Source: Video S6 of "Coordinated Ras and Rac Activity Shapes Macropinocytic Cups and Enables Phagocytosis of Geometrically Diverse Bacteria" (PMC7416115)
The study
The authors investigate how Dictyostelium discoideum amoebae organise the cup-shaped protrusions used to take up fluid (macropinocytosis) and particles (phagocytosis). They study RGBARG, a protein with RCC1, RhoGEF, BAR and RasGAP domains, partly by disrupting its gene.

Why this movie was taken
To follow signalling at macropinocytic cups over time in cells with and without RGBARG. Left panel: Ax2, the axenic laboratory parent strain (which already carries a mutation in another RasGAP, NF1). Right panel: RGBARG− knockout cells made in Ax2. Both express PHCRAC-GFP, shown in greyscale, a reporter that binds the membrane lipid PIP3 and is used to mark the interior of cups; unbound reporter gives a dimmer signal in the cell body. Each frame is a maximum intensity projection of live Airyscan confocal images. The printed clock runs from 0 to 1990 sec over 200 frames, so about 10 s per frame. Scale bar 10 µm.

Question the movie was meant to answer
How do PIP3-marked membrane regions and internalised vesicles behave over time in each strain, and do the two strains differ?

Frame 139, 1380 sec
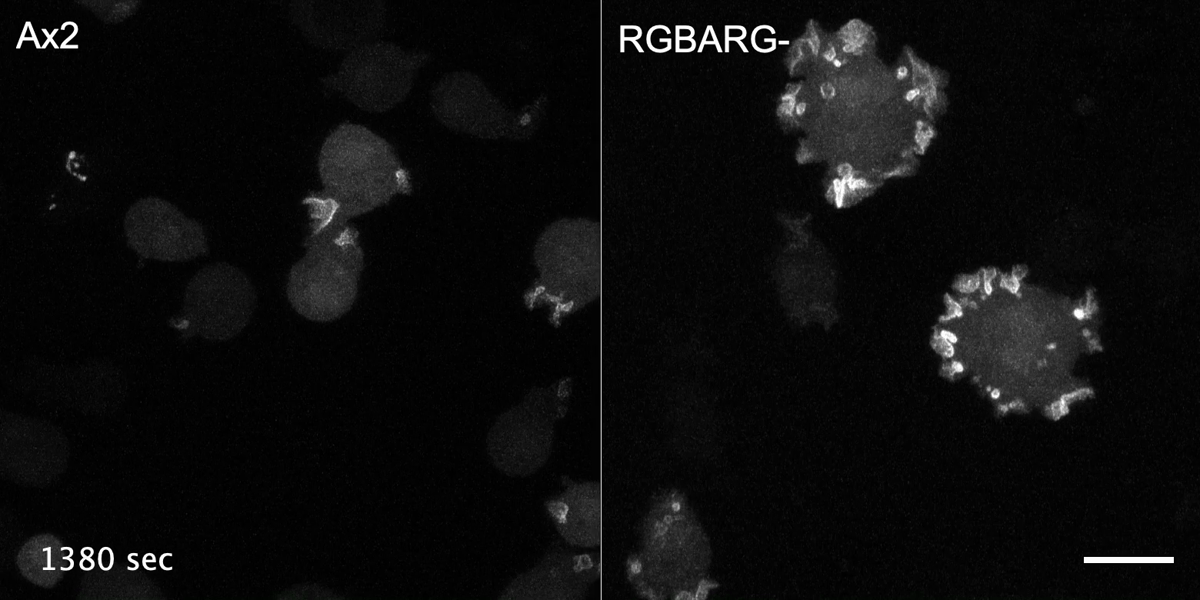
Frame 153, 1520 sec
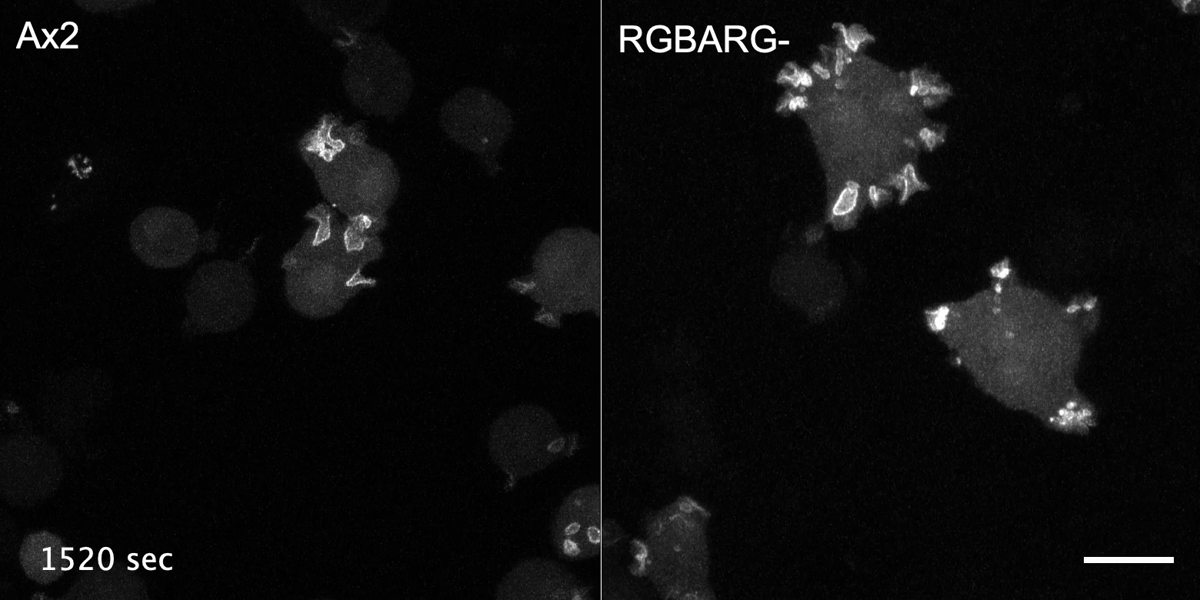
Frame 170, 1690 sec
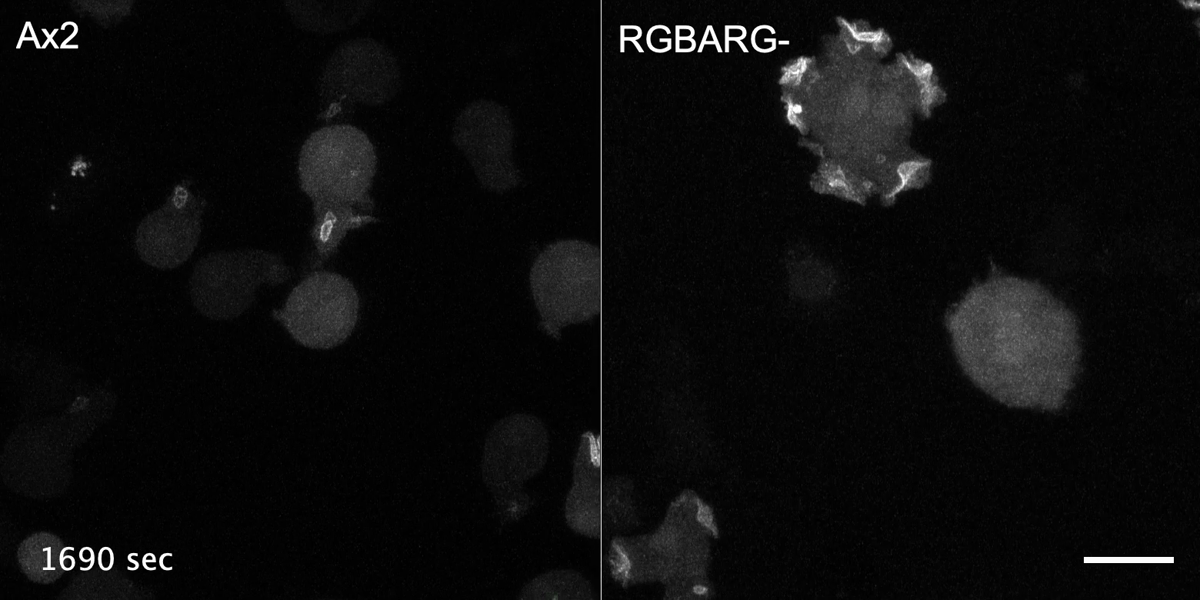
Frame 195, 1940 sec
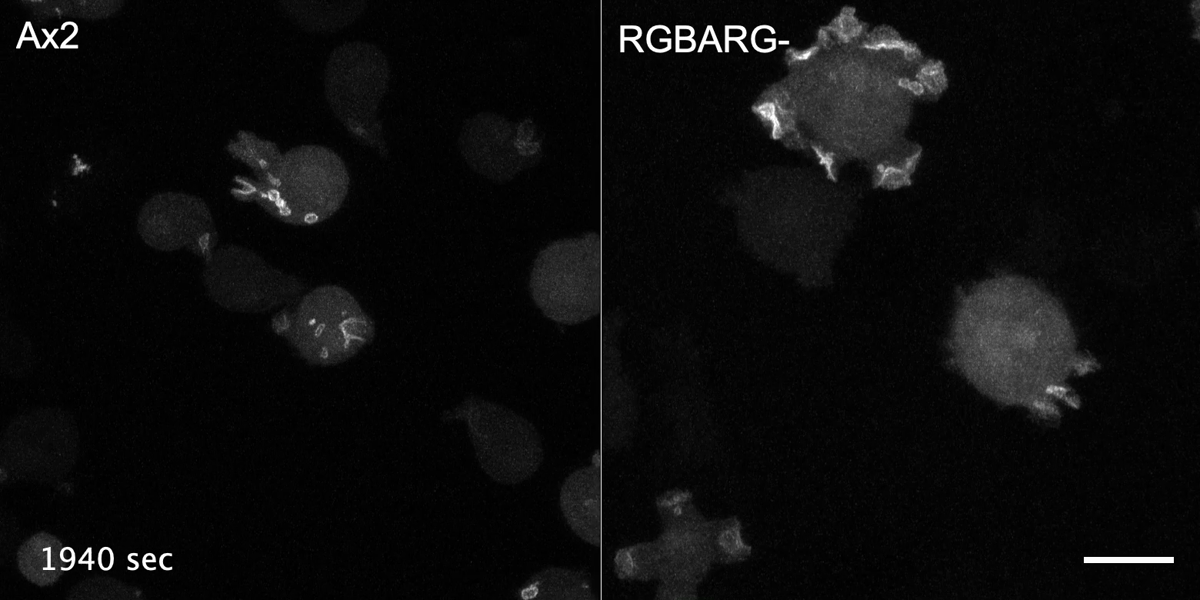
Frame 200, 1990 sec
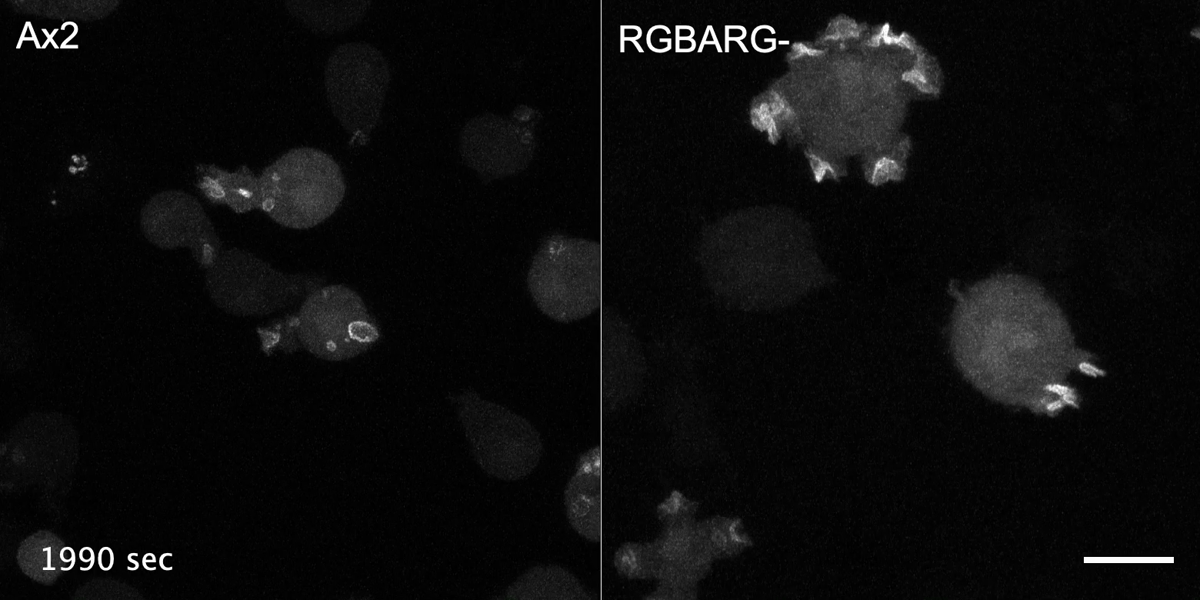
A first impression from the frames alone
A hyperactive knockout compacts its PIP3 domains, goes silent, and restarts in a different mode. Seen: cups around the margin tighten into very bright clusters (about 1430-1520 sec), mostly at corners. All visible domains are lost by about 1660, and the cytoplasmic signal looks brighter as the cell rounds up. After a flicker near 1770, activity returns in one sector as narrow, rod-like cups and does not return to the whole margin by 1990. Inference: the cell may have two states (domains all round, or quiet and then local), with hysteresis, and compaction may be the step before collapse. The background predicts more signalling without a RasGAP, not an all-or-none shutdown. Light stress, substrate detachment or an aborted mitosis could also explain it.

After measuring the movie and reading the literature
Overactive mutant cell briefly loses visible feeding signals
One of four filmed mutant amoebae, whose edge is normally covered in signalling patches, lost every visible patch for roughly two to three minutes while it rounded up, then restarted weakly on one side; the same cell had earlier recovered its whole edge from a similar but partial loss, and why it happens is untested.

Cause first: nothing here tests what triggers this event, and the count is small. One of four knockout cells loses every visible patch cleanly.

That cell's margin carried about 13 PIP3 patches over some 80% of its sectors. From about 1350 to 1430 s they tightened: brightness per area rose from 1.76 to 2.16 while total excess stayed about level. Patch area then fell from 34 to 1.5 µm2 in 140 s and stayed at zero for 100-180 s across four thresholds, with one faint blob visible by eye late on. Cytosolic reporter rose 37% and the cell rounded from 251 to 180 µm2. A few rod-like cups then returned in one sector. Background was steady and the top cell stayed active, so lamp and global focus are excluded.

The interpretation is only partly supported. The same cell had nearly collapsed at the start: occupancy fell from 0.89 to about 0.22 and the whole margin recovered by 360 s. A weak late restart watched for 170 s is therefore not a demonstrated second state or hysteresis. Tightening preceded only one of four dips clearly.

Replication is weak. The lower-left knockout loses patches for about 150 s and restarts on one side, but it touches the frame edge and is not silent at the lowest threshold. The dim knockout shrinks to a blurred disc around 1590-1720 s, as if lifting off, so its spells do not count. That same sight strengthens detachment as a trigger for the bright cell, as does a 33% fall in its projected signal. Against it, patches were half gone before most of the shrinkage. Silence across cells clusters near 1700 s but not significantly (p = 0.09). Mitosis is unlikely: nucleus-like bodies persist and nothing divides. Ax2 cells are often patch-free, so silence is not peculiar to the mutant; losing many patches together is what stands out.

Best guess: whole-cell loss of self-reinforcing Ras/PIP3 signalling tied to spreading (about half likely), with detachment or light stress close behind. The paper says patches 'rarely dissipated completely' and shows the persistently active cell in Fig 3F over nearly the same minutes. The nearest known result is reversible whole-cell switching in NF1-null cells; single-cup fading is known in Ax2. Two short RGBARG- movies show no silence, a weak test. This is a modest qualification of 'persistent', resting on one clean cell.

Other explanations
1) Detachment/rounding with or without light stress as the trigger, about 35%. For: cell area falls 251 to 180 µm2; the dim knockout cell shrinks to a small disc with a blurred halo at frames 160-173, as if lifting off, in the same minutes; knockout silent cell-frames by quarter 0, 7, 6, 19%, though this includes the unreliable dim cell; 5 of 8 tracked cells across both panels are silent together at frames 170-172, not significant by circular shift (p = 0.09). Against: patch area passes half (fr 152) before most shrinkage; Ax2 rises only 21, 31, 28, 32%; an early collapse within 170 s; top cell unaffected; restart under continued imaging. 2) Domains outside the imaged volume, about 10%. For: dim cell shows the stack does not hold every cell fully (inference); projected signal -33%. Against: fading in place at corners, outline stays sharp. 3) Mitosis/aborted mitosis, about 4%. Against: several nucleus-like bright bodies before, during and after, and one in the lower-left cell; no division. No nuclear marker. 4) Segmentation/display/bleaching, about 1%: four thresholds agree.

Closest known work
Nearest opened: PMC9563996 (passages): NF1-null DdB cells switch spontaneously and reversibly between small-patch amoeboid and wave-filled fan states (48 events in 94 recordings), the fan ending by breakdown of the basal wave. Same: reversible whole-cell change in a RasGAP mutant. Differs: NF1, basal wave; low state keeps patches. PMC7614961 (passages): Ax2 cups fail, most commonly the PIP3 domain fades, or constricts without closing; single cups, not whole cell. PMC5154761 (passages): self-organising patches, 62% of cups from splitting. PMC7416115 (source, opened): persistence, 'rarely dissipated completely'. Abstracts only: PMC2907310, PMC6432713, PMC6203803, PMC5813501. LEFT AS NEW: simultaneous loss of all visible cups in one RGBARG- cell, and its earlier partial loss with full recovery; my nine searches found no report of this, which is a limited search.

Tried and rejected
Hysteresis/permanent mode switch: same cell recovered fully at frames 17-37. Compaction as general precursor: 1 of 4 dips. Knockout-specific silence: Ax2 tracks are patch-free in 21-32% of cell-frames against 0-19% in knockout; only a subset of Ax2 tracks, dim cells threshold-limited, few patches to begin with; no patch-number-matched Ax2 test. Lower-left cell as clean replicate: downgraded, edge contact and not silent at 1.35x. Dim cell's spells at 113-118, 126-131, 162-173, 194-200: not used; small puncta visible at some of these frames, it lifts away at 160-173, and its outline merges with other cells. Cross-cell synchrony: p = 0.09. Simple reporter release with conserved signal: projected total falls 33%. Checks printed nothing and were redone as 19, 40, 41.

